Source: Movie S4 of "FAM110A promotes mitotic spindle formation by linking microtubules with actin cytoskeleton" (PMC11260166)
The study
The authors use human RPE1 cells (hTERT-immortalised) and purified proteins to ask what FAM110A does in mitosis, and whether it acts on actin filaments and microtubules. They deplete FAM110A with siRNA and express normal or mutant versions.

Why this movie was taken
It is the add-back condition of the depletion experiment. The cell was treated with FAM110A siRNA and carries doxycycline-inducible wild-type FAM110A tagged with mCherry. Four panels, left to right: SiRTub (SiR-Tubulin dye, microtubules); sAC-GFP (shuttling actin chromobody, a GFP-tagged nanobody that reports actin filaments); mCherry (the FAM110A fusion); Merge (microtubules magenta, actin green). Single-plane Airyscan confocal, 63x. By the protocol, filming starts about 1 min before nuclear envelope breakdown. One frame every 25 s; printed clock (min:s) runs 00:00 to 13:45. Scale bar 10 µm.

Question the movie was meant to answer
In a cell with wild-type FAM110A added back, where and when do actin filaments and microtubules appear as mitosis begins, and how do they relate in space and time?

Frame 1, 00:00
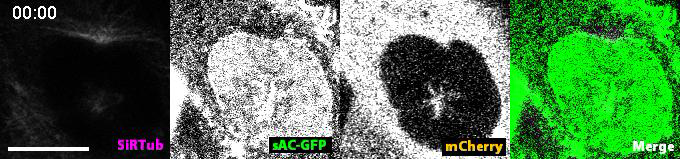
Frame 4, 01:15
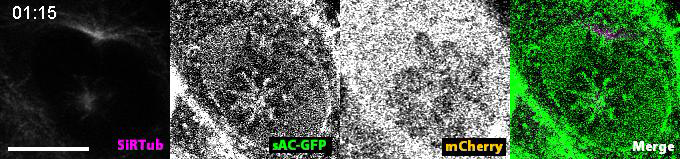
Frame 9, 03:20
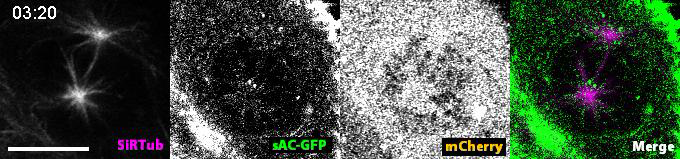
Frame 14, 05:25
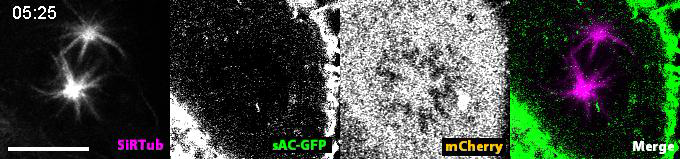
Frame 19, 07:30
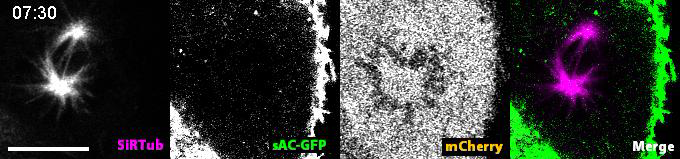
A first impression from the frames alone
An actin-probe focus and a FAM110A star share the inner centrosome while the envelope still holds. Frames: at 00:00 FAM110A is strongly excluded from the nucleus except for a branched star at the inner tubulin patch. The chromobody has a brighter streak in the same place. Knowledge: RPE1 centrosomal actin is usually described around envelope breakdown. Inference: a fold containing only cytoplasm should look chromobody-poor, so filaments may already sit in an envelope pocket around the centrosome before general leakage. Binding of FAM110A there is possible but not shown.

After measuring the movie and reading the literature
Centrosomal actin appears while the nucleus is leaking
In this one rescued human cell, and in one of two control cells, an actin probe gathers around a centrosome before the nuclear contents have fully mixed with the cytoplasm, whereas the star of FAM110A at that spot needs no actin binding and may be just cytoplasm in folds or protein on microtubules.

When a human cell enters mitosis its centrosomes press into the nucleus and the envelope becomes leaky. The first reader saw that FAM110A is kept out of the nucleus except for a star at the inner centrosome, and that the actin probe is brighter there.

What cannot be tested comes first: there is no inert mCherry, envelope marker, depth series or frame before leakage. A sealed pocket is therefore untested, and so is cause.

Both signals are real in this cell. The probe under the star reads 228, 203 and 181 against 199, 171 and 134 around it, and random placements rarely match this. The patterns agree in angle, and the arms persist into the clear actin star of frames 4-5. Bleed-through fails.

The FAM110A star needs no actin binding. It is no brighter than cytoplasm, and the mutant lacking the actin-binding region makes the same focus (1 of 1). Cytoplasm in folds may be enough, but both proteins are enriched at metaphase poles and the pole here is later slightly brighter than typical cytoplasm, so microtubule binding is an open alternative.

The probe is harder to explain as cytoplasm, which is probe-poor: a mixture predicts 100-157, and 180-226 is observed. One uniform test, centre over surroundings, gives 1.14-1.32 in frames 1-3. Among other cells with nuclear probe still high, one of two controls shows an excess (S2, 1.12-1.31; S8 does not) and none of three perturbed cells does; S9 is a poor match. Early centrosomal actin is the likeliest reading, at about 65% for this cell. Against it: the failing control, a model that also under-predicts the mutant, frame 1 no brighter than a clear nuclear patch, and late excess in the mutant (1.10-1.26).

'While the envelope still holds' is too strong. Nuclear FAM110A rises 29, 45, 99, 169 and nuclear probe falls 222, 195, 145, 73 over frames 1-4. Actin before complete mixing is supported; actin before any leak is not.

The source paper already shows the configuration: fixed prophase cells in Fig. 3A and this cell in Fig. 4D, with population counts for actin rescue in Fig. 4E-G and S4. Its '125 s' column seems, by eye, to pair panels from different times. Centrosomal actin asters in the disassembling nucleus and envelope actin before breakdown are published. What remains is a timing hint from one rescued cell and one of two controls. A lamin marker, inert mCherry and earlier filming would settle it.

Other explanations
(a) FAM110A recruited by prophase centrosomal actin. For: it binds actin in vitro and Fig. 3A marks colocalization. Against: mutant has the same focus, no excess over cytoplasm on clear arms. About 12%.

(b) sAC excess is nucleoplasm in chromosome-free grooves or out-of-focus nucleoplasm. For: frame-1 star equals a clear patch; S8 shows no excess. Against: frames 2-3 exceed the patch (202 vs 195, 180 vs 145), arms persist into frames 4-5, S3 and S5 folds are dark at comparable nuclear sAC. About 25%.

(c) Local envelope holes at the centrosome. Compatible with early actin; untestable without an envelope marker. About 25%, overlapping the best explanation.

(d) Filaments in a fully sealed pocket (first reader). Nuclear mCherry rises and sAC falls from the first interval; no pre-leak frames. Not testable here; about 12%.

(e) Bleed-through: below 3%.

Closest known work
Nearest: PMC11260166 (source, opened): same configuration in Figs 3A and 4D. Left as new: only the order within one movie (actin excess before FAM110A equilibrates) and that the mutant's identical focus makes actin recruitment unnecessary.

PMC6520610 (passages opened): Plessner 2019; sAC and phalloidin show centrosomal actin asters protruding into the disassembling nucleus before kinetochore fibres; RPE-1 filmed with sAC and SiR-Tubulin. Same structure; dated to prometaphase, no FAM110A barrier read-out.

PMC7262599 (passages opened): Stiff 2020; prophase perinuclear actin contacting centrosomal microtubules before NEBD, also in RPE-1; a ring, not a star in a fold.

PMC6634967 (passages opened): Booth 2019; acto-myosin on the cytoplasmic face of the envelope before NEBD (U2OS), actin on the envelope in RPE; not centrosome-focused in the passages read.

PMC7028370 (abstract only): F-actin ruptures the starfish oocyte envelope.

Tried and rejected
Bleed-through (rejected). Chance overlap. Large channel misregistration: best shift 0-3 px. FAM110A enrichment on actin arms: higher on than off arms (f5 180 vs 136) but not above cytoplasm; off-arm areas are probably chromosomes. S8 as a repeat: withdrawn after the uniform test. 'FAM110A never exceeds cytoplasm': withdrawn, several later pole values are modestly above the median. Tubulin and sAC share all arms: rejected, r 0.01 in frame 2. S8 tracking in frames 1-6 and saturated S2 frames 1-4 not used. Movie S1 could not be viewed.

